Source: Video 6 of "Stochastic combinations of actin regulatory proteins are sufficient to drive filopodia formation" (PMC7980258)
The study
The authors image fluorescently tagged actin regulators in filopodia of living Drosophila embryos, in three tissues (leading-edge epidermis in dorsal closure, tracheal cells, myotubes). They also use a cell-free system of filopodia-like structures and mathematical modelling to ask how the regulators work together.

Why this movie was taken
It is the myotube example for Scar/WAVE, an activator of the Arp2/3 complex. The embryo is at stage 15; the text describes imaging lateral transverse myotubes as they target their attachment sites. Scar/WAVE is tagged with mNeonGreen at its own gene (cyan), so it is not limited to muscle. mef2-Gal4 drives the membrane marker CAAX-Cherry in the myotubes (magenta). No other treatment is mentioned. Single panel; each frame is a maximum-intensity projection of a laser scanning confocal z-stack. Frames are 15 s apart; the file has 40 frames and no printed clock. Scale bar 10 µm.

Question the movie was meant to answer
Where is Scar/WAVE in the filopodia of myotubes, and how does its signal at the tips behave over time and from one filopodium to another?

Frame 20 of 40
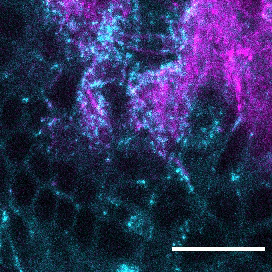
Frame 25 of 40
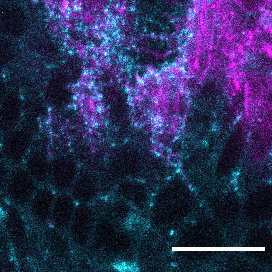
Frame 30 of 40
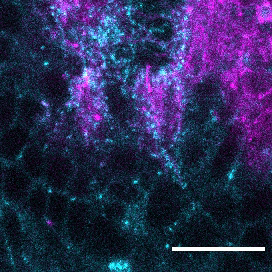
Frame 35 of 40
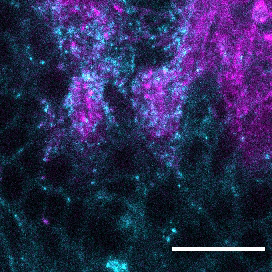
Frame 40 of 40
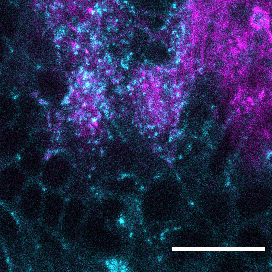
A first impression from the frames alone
Short, straight, Scar-poor CAAX-Cherry streaks form inside the lobes; one seems to grow from a persistent Cherry spot. In the middle lobe a Cherry-rich streak is near the front at frames 26-27. By frames 29-30 a sharp straight streak lies nearer the rear, with its end projecting past the margin facing the rounded unlabelled cell. In the first lobe a compact Cherry spot present from about frame 27 elongates at frames 31-33 into a streak about 3 µm long that lasts to about frame 38. The streaks carry little Scar although the membrane around them is Scar-rich. The spot-to-streak change adds an option beyond the folds or crossing filopodia in the notes: membrane tubulation, for example a tubular endosome or plasma-membrane invagination. In other work muscle cells build tubular membrane systems, but no link to that is shown here. Identity of the streak from frame to frame is inferred.

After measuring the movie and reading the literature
Short bright membrane rods inside young fly muscles
In two movies of living fly embryos, the membrane label in developing muscle cells shows short-lived bright spots and straight rods 1–3 µm long, most simply read as internal compartments such as endosomes or lysosomes that change shape, though surface folds were not ruled out.

Developing fly muscles in this movie carry a lipid-anchored red membrane marker. The first reader saw short red streaks inside two lobes, poor in Scar, one growing from a spot, and suggested membrane tubules. What cannot be tested comes first: the file is a projection without depth slices or compartment markers, so "inside" and "tubule" are inferences. One test went against the claim: across 37 elongated objects Scar equals its surroundings (median ratio 1.00), though single streaks range from 0.74 to 1.43.

The streaks are real. A line filter reaches 14-16 in the lobes against a shuffled maximum of 10. Rod-shaped objects appear in 13 of 40 frames. The best-followed object sits in the first lobe: a spot 0.65 µm long at frames 27-29 becomes 1.3 µm by frame 33 at constant width. Its eight-frame chain was never matched in 2,000 shuffles. After frame 33 lengths and positions jump, so the later sharp streak may be another object.

How general is spot-to-rod? In this movie 2 of 4 chains lasting four frames show it, one possibly by merger. In the other myotube movie 4 of 12 do, but 4 of 12 show the reverse. Shape change therefore repeats; directed growth does not. Most objects are lost within 45 s. Rods themselves repeat strongly there: 44 of 197 objects, in 29 of 40 frames, with Ena tagged rather than Scar.

The middle-lobe streak moves rearward 0.5-1.1 µm per frame while the surrounding texture barely moves. It, or a successor, then has a dim tail beyond the margin, which fits a fold or filopodium base as well as a tubule.

Thin processes on dark ground mostly read 40-140, rods 207-251, and projection does not add brightness through depth. Single edge-on lobe margins are also dimmer (95th percentile 101-158). This disfavours thin crossing filopodia, but a two-sheet fold could be that bright.

I favour endosomal or lysosomal compartments that change shape, at about even odds for the first-lobe spot and the Video 5 rods, lower for the middle-lobe streak. Folds are the main rival.

The source paper does not mention them; Figures 1 and 7 show and plot filopodia only. The nearest paper opened reports membrane-marker puncta linked to endosomes and lysosomes in embryonic fly myotubes; tubular lysosomes in fly muscle and CaaX-marked tubules in zebrafish muscle are also known. What is left as new is rods, and spot-rod changes, in two movies of stage-15 myotubes.

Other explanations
1. Surface folds or ridges seen edge-on, or double membrane where cells abut: about 30% for the first-lobe and Video 5 objects, about 35% for the middle-lobe streak. For: two apposed sheets could reach streak brightness; streaks often follow the lobe axis. Against: compact spot origin of one object, movement relative to texture, single edges dimmer. Not excluded.
2. Filopodia or their thick bases on the lobe: about 10% overall, about 30% for the middle-lobe streak, which has a dim tail beyond the margin. Brightness argues against thin crossing filopodia, but bases reach 140-190 and a brighter neighbour could evade the test.
3. T-tubule precursor or invagination: under 5%; no continuity with the surface is shown.
4. Fluorophore aggregates or Cherry trapped in lysosomes: about 5%; overlaps the main reading. Shape change argues against rigid aggregates.
5. Different objects linked by eye: likely after f33 and possible between f29 and f30; for f27-33 rejected by shuffle.
6. Noise or codec: rejected.

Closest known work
Nearest: PMC4256407 (opened, passages). Membrane-marker puncta in Drosophila embryonic myotubes colocalise with Sns, which colocalises with Rab5 and LAMP. Same: membrane-marker bodies in embryonic myotubes. Differs: pharyngeal muscle at fusion, puncta; no rods in the passages read. Left as new: rods of 1-3 µm, and changes between spot and rod, in body-wall myotubes at stage 15.
PMC4574298 (opened, passages): tubular lysosomes in Drosophila muscle extend, retract, divide and fuse. Same: dynamic tubules in fly muscle. Differs: an extensive network marked with Spin-RFP; no embryonic myotubes in the passages read.
PMC7381618 (opened, passages): zebrafish muscle, CaaX marks T-tubules, and dynamic endocytic tubules start at the sarcolemma. Differs: organism, sarcomere association, regular spacing.
PMC12778051 (opened, passages): T-tubule formation in fly larval muscle, not embryo.
PMC6127725 (opened, word search): myotube filopodia; no match for CAAX, puncta, vesicle, tubule.
PMC3753550, PMC5249261 (not opened, abstracts): tubular endocytosis in fly epithelium; T-tubule remodelling in fly abdominal muscle.

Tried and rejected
Scar depletion on streaks: not found as a rule. Net growth from spots: not supported in Video 5, 4 forward and 4 reverse. Noise null and frame shuffle: streaks and the first-lobe chain exceed both. Peak-following in Video 5 jumped between neighbouring rods, so mutual-nearest linking was used instead. Ring-like vesicle upper right f30-40: radial fit ran to the search edge, not used. Video 2 control: saturated.

